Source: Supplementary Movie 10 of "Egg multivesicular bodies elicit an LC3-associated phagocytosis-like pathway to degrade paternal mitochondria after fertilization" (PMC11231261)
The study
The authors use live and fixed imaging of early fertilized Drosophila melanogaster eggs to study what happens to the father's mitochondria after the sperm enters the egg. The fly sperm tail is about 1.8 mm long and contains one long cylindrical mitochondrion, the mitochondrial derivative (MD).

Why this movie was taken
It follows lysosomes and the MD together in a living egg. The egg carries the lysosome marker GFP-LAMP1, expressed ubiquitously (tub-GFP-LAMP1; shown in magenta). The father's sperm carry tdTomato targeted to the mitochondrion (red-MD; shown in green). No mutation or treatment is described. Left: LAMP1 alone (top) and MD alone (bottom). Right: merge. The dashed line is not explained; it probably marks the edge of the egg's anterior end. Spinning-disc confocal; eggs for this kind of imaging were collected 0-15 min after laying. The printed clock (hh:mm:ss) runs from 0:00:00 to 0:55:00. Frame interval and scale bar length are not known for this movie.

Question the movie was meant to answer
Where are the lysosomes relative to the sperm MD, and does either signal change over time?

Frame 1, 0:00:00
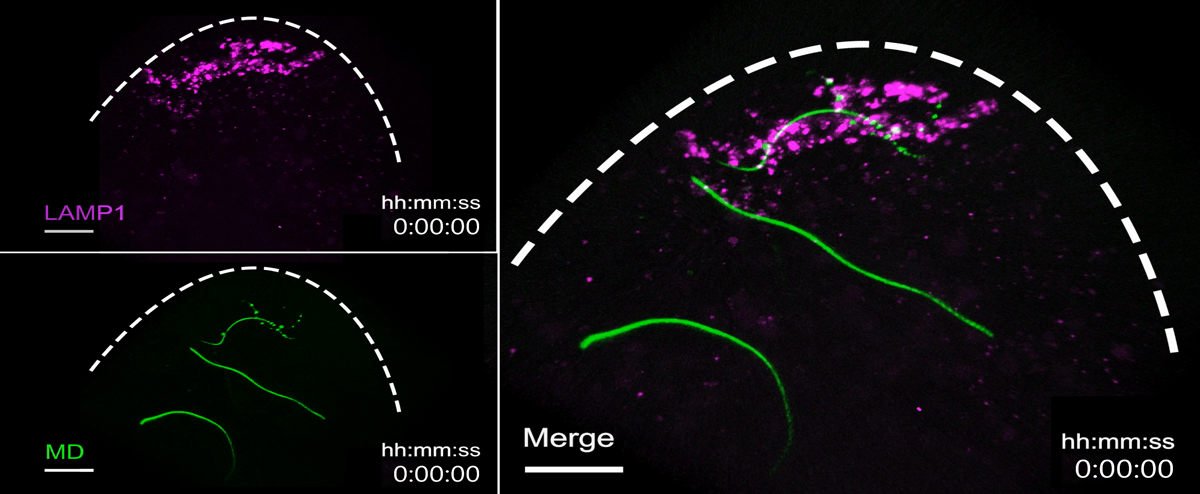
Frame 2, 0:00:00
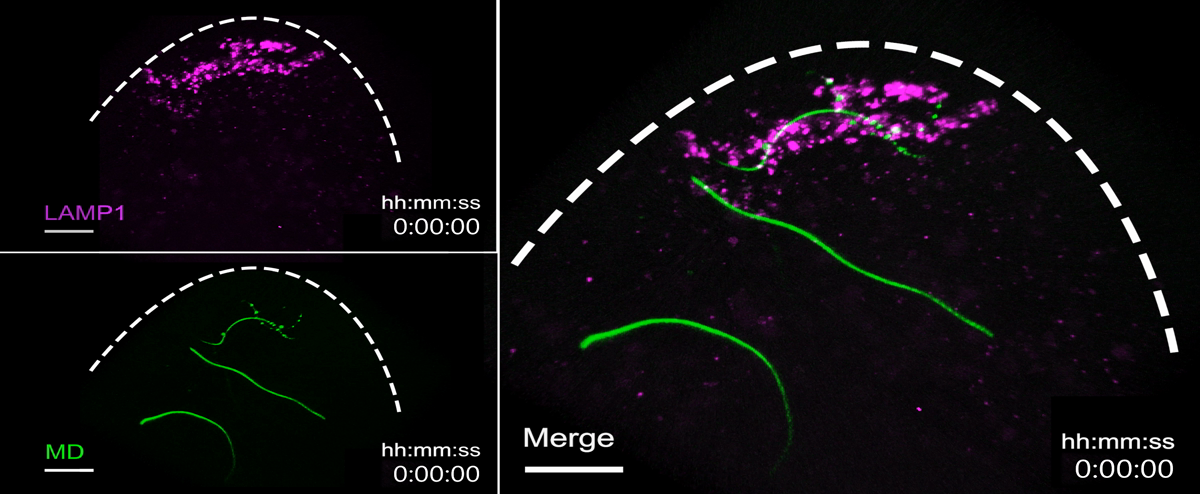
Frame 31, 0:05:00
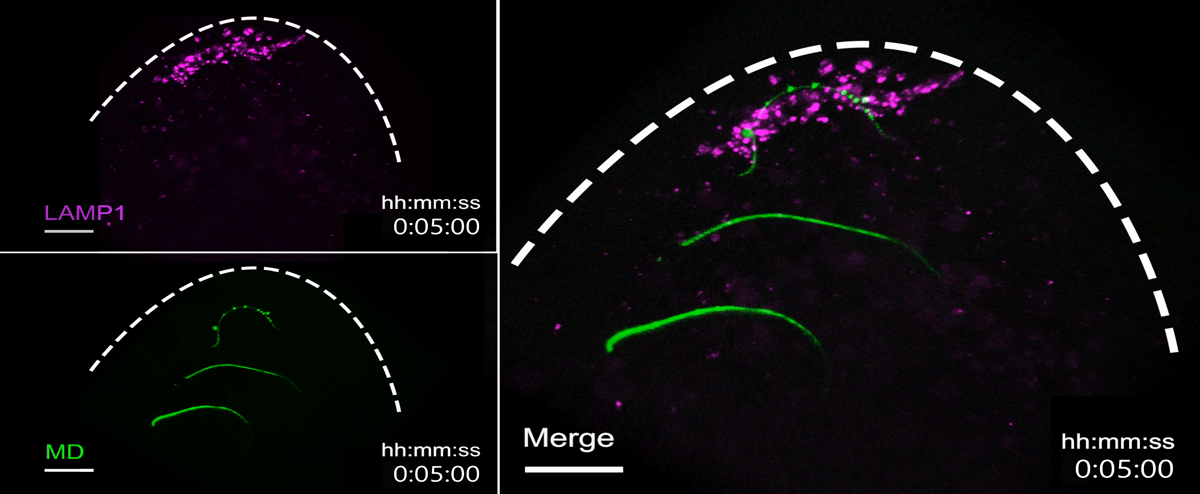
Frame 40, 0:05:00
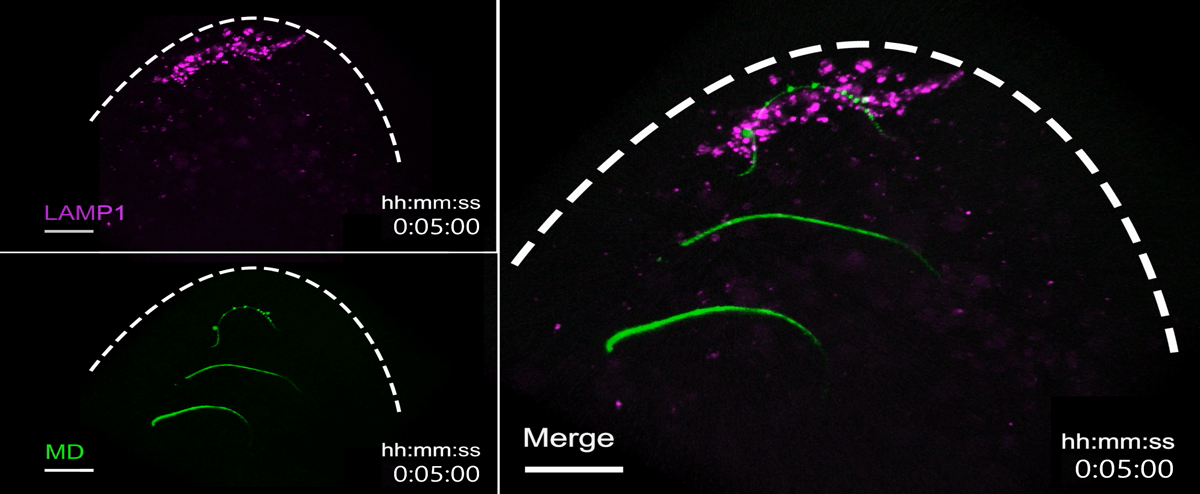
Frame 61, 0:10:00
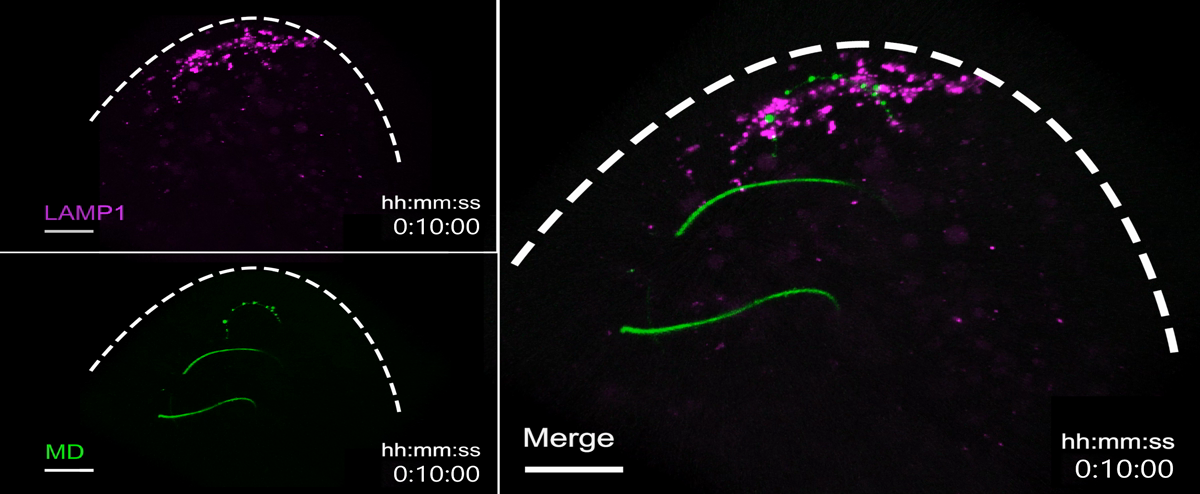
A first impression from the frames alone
Beading appears in sequence along the anterior MD, like a front travelling from one end. Seen: at 0:00:00 the far flank is already dots while the crest and hooked tail are smooth. At 0:05:00 the crest is beaded and the tail still smooth. At 0:10:00 the tail is a few dots. The LAMP1 band covers both flanks at 0:00:00, so lysosome presence alone does not give this order. Inference: breakdown may start at one point, such as a free end, a rupture or the part that entered at a particular time, and spread along the tube as tension or internal support is lost. The notes describe local beading but not this direction. Caution: three time points, one egg, and unequal depth along the arc could mimic an order.

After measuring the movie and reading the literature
Sperm mitochondrion beads up region by region
In one newly laid fly egg, one stretch of the father's thread-like mitochondrion turns into beads in the order right flank, crest, hooked tail, and one stretch in one other egg also beads region by region, but three other beading strands show no clear order, and five-minute sampling cannot tell a travelling front from neighbouring regions breaking down at different times.

What is missing comes first. No stack, sheath label or sperm-polarity mark exists for this movie, so a travelling front, its cause and its starting end cannot be tested. What can be tested is order.

After the fly sperm enters the egg, its single long mitochondrion (MD) is wrapped by egg vesicles and destroyed. In Movie 10, which has 12 distinct images 5 min apart, one traced arc in one egg does bead in order. At 0:00 contrast is 0.41-0.67 on the right flank and 0.06-0.17 on most of crest and hook. At 5 min the crest reaches 0.70 while the hook is intermediate (0.19-0.35). At 10 min every window is at least 0.58. A deeper strand measured identically stays at 0.04-0.15 where bright. The MD-only panel agrees. Smooth parts are not wider than beaded parts, so defocus is an unlikely cause, though the dim hook tip is less secure.

Several facts speak against one front. A swelling already sits at the hook bend at 0:00. The flank is at least two crossing strands. All crest beads appear within one interval.

Across movies the count is modest: ordered beading in 2 of 5 beading strands, in 2 eggs. In Movie 1's arrowed arc, contrast at 9 min is 0.09-0.13 in the lower-middle; at 12 min 0.14-0.26 from the middle downwards and under 0.1 above; at 15 min 0.31-0.38 in most of the upper part, with the uppermost window still 0.145. One isolated upper dip at 6-9 min does not fit and was not counted. Three other strands in that egg bead at scattered sites, by eye. Most MD in Movie 2 fades without beads, and Movies 5, 8 and 9 are weak negatives.

Lysosomes are not a sufficient explanation: two crest beads lie where LAMP1 is lowest, and a smooth shoulder lies under strong LAMP1. Yet at 0:00 the swelling and inner flank do have more LAMP1 than the smooth crest, and crest correlation is 0.48, so a partial role is open.

The paper reports asynchronous degradation along the flagellum and budding of MD pieces; Fig. 3b shows buds crowded at one end of a segment and Fig. 8d draws the stages in sequence. I found no plot of onset against position. My inference, about 60%, is that neighbouring stretches reach the same late stage at different times. A self-propagating pearling front stays possible (about 17%); mitochondrial pearling is already known. Full-depth stacks every 10-20 s with sheath, MD and polarity labelled would decide: a front predicts onset rising with distance from one site, staged breakdown predicts onset following local sheath age.

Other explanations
1. True travelling front (pearling or loss of support spreading into smooth tube). The needed test, onset against position at 10-20 s in full depth, cannot be run here. For: in 2 of 5 beading strands a beaded part borders a smooth part, and in Movie 1 the border moves on over three 3-min steps. Against: second early site, no direction within the crest, scattered onset in 3 of 5 strands, and beading in the Movie 1 arc begins inside the segment, not at the visible lower end. About 17%.
2. Depth or focus mimicry. Cannot be fully tested without stacks. For: segment ends fade and arcs shorten or move. Against: at 0:00 smooth crest and hook are 2.5-3.5 px wide against 3.5-5 px for the beaded flank, smooth and beaded intensities overlap, and the bright deeper strand is smooth. The dim hook tip is least secure. About 12% as the main cause.
3. Lysosome contact sets the order. For: crest correlation 0.48 at 0:00 and higher LAMP1 at the swelling and inner flank. Against: no correlation at 5-10 min, smooth shoulder under strong LAMP1, beads where LAMP1 is lowest. Contact between time points is untested. About 7%.
4. Display clipping hides early beads in bright parts. Against: in Movie 1 beads appear first in the brightest, most clipped part. Under 5%.

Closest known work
PMC11231261 (source, opened; passages plus Figs 3, 6, 8) is nearest: same event, asynchronous MD degradation and budding. Left as new: only the explicit order along two individual stretches. PMC13627768 (opened by passages): review of mitochondrial pearling, beads on a continuous tubule, spacing about 1 um; no sperm or degradation front in the passages read; it lists Goldstein et al. 1996 on front propagation in pearling of tubular vesicles (title only, not read). PMC11706780 (abstract only, not opened): axon pearling set by membrane mechanics. The earlier Drosophila study cited as ref. 42 was not found and not read; it may show the same.

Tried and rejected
LAMP1 overlay as source of the dots: rejected, MD-only panel agrees. Lysosome position as sole predictor: not supported at 5-10 min, but the 0:00 evidence is mixed (crest correlation 0.48). Blur of smooth parts: not supported by widths, except the dim hook tip. Movie 1 measurements that do not fit a clean spread: contrast 0.185-0.198 at 6 min and 0.23 at 9 min near position 48 in the upper arc, caused by one isolated dip near a neighbouring strand (I did not count it); dim ends give 0.1-0.2 at all early times; the uppermost window is still only 0.145 at 15 min and 0.168 at 18 min; the arc shortens from 203 to 58 px, so positions are not fixed. Not testable: sperm head or tail polarity, sheath age, depth.

